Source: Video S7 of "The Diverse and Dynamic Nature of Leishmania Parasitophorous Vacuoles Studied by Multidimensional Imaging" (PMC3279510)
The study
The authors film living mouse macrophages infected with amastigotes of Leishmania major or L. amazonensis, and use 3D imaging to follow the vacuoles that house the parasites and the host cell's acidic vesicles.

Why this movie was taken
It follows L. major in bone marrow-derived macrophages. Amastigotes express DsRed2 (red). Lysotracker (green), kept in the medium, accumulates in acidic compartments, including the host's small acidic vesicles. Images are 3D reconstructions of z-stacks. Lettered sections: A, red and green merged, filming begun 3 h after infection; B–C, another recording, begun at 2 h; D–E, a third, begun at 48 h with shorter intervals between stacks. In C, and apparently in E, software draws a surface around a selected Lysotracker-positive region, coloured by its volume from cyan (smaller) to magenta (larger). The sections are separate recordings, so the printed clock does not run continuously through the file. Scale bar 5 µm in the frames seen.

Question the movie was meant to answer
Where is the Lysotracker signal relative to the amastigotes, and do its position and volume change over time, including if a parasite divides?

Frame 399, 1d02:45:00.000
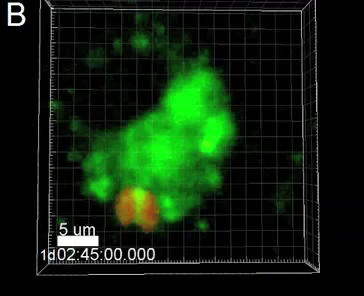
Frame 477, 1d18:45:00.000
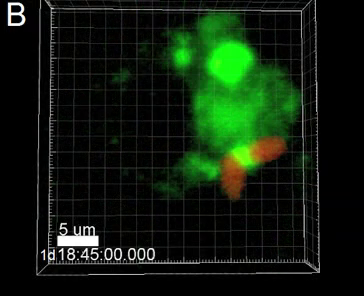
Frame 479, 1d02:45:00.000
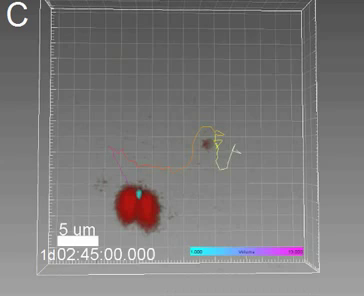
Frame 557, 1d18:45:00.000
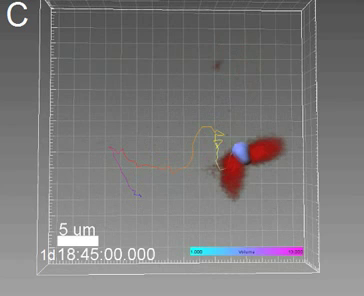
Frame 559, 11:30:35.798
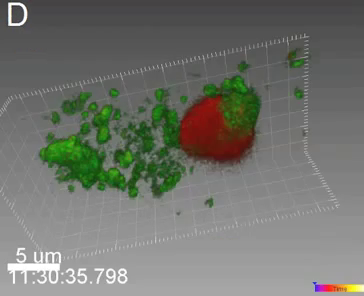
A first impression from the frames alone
Daughters hinge open around one acidic compartment that stays at their joined poles. Seen: the lobes lie side by side, then open into a V. Their outer ends separate while their inner ends stay together at one Lysotracker-positive body, which enlarges from a small bead at the seam to a wedge and never splits. Established: Leishmania fission generally runs from the flagellar end, leaving the posterior ends joined last, and amastigotes of some species attach to the vacuole membrane by the posterior pole. Inference: the acidic body may mark the shared posterior attachment site, where host membrane is delivered, or its swelling may help pry the daughters apart. Neither pole identity nor force is shown.

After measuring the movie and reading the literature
Dividing Leishmania pair splays around one acidic spot
In one filmed pair of freshly divided Leishmania inside a macrophage, the two parasites spread apart like a V while their inner ends stay beside one acidic spot; the paper already shows and plots that spot, and the movie cannot say whether the spot causes the spreading.

What cannot be tested comes first: no movie here carries a parasite polarity marker, this recording has no vacuole-membrane label, and nothing was perturbed. The posterior-attachment and prying ideas therefore remain untested. The measured case is 1 pair; sections B and C show the same recording.

Leishmania major lives in tight vacuoles that must divide when the parasite does. In this pair two daughters lie nearly side by side, then open into a V while their inner ends stay at one Lysotracker-positive body, single in 40 of 40 kept frames. Axis angle is about 5° until 34 h, 35° from 36 to 40 h, and 110° at the end. Outer ends separate from 2.4 to 8.5 µm; inner ends stay 2.1-3.1 µm apart. Tilt may contribute to the middle step. The body does not simply enlarge: it grows, dips, peaks and shrinks, as the authors' own plot shows, and the first bead is below their 5 µm3 detection limit.

Does swelling open the V? Evidence is mixed. Against: volume grew several-fold with little opening, the opening began during a volume dip, and the D-E body grew over 4 h with no visible opening. For: volume and angle then rose together for about an hour, and body area follows angle (rho 0.74, circular-shift p = 0.03). The apparent inverse relation afterwards fails an autocorrelation-aware test (p = 0.06). One series cannot settle it.

Repeats are limited. S6A has a green wedge at a V, 1 of 3 other movies opened. In S8 the green spot mostly lies beside the pair. In section A the cleft faces away from the nearest green cluster in 2 of 2 dividers, by eye, but one parent's earlier cluster lay on the cleft side, and the paper puts vacuole furrows near the anterior pole.

The plainest account is residual shared acidic lumen or a lysosome docking site where daughters remain together. The 16 h duration, against about 100 minutes of membrane-marked double occupancy in another cell, leans towards docking, but neither is shown.

The source paper already shows this pair as a V with the body at its joint (Fig 5D), plots the volume (Fig 5E), claims five further cases, and discusses polarity, membrane-input hotspots and parasite poles. Fig 6 adds only vesicle counts. Later work places host ESCRT proteins between dividing L. donovani vacuoles. What is new is one pair's opening angle and end separations, so I score it low.

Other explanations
1. Swelling prises the daughters apart (about 10%; not testable as cause here). Against: volume rose from about 1 to about 10 while the measured angle stayed near 5° for 4-5 h; opening began in a dip (frames 517-519, volume about 6); D-E body grew without visible opening (1 pair); no lead of volume changes over angle changes (rank correlation 0.05 at lag 0, 0.04 at +1). For: in frames 519-523 volume doubles (6 to at least 13) as the angle goes 16° to 38°; body area correlates with angle (rho 0.74, circular-shift p = 0.03), although a widening notch would also expose more of the body. The inverse volume-angle relation after opening (rho -0.66) is not significant once autocorrelation is respected (circular-shift p = 0.06; 0.08 without the last frames), and the whole-series correlation is positive (0.42, p = 0.47). So neither coupling nor its absence is established.
2. Posterior-pole attachment site (about 25% as the pole's identity; compatible with the best reading). For: promastigote furrows run anterior to posterior; in section A the cleft opens away from the nearest bright green in 2 of 2 dividers, judged by eye. Against: one of those parents had its pre-division cluster on the side where the cleft later appeared; the paper places furrows near the anterior pole and the pre-division cluster probably at the flagellar pocket.
3. Parasite flagellar-pocket signal (about 15%). For: polar clusters precede division. Against: a single body shared by two daughters.
4. View rotation explains the whole opening (about 10%).

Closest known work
Nearest: PMC3279510 (opened; the source): same pair, cluster, volume trace and interpretation. Left as new: only the opening angle and end separations of that one pair.
PMC12453208 (opened, passages): L. donovani vacuole scission uses host ESCRT, with TSG101 and CHMP4B between daughters; a different species and no acidic body tracked.
PMC10927142 (opened, passages): L. mexicana promastigote furrow runs anterior to posterior with daughters twisting apart; no vacuole.
PMC2998430 (opened, passages): tight L. major vacuoles undergo fission as parasites divide; no junction body in those passages.
PMC4760377 (opened, passages): amastigote flagellar pocket structure; background.

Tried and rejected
First segmentation lost one daughter after separation; redone with both. My first reading, that volume and angle are inversely related after opening, was withdrawn: naive p = 0.003 became 0.06 under circular shifts. No lag lead found. Section B intensity rejected as near saturation. Polarity and membrane tests cannot be run on these movies. Searches found no separate report of an acidic hinge in dividing amastigotes.

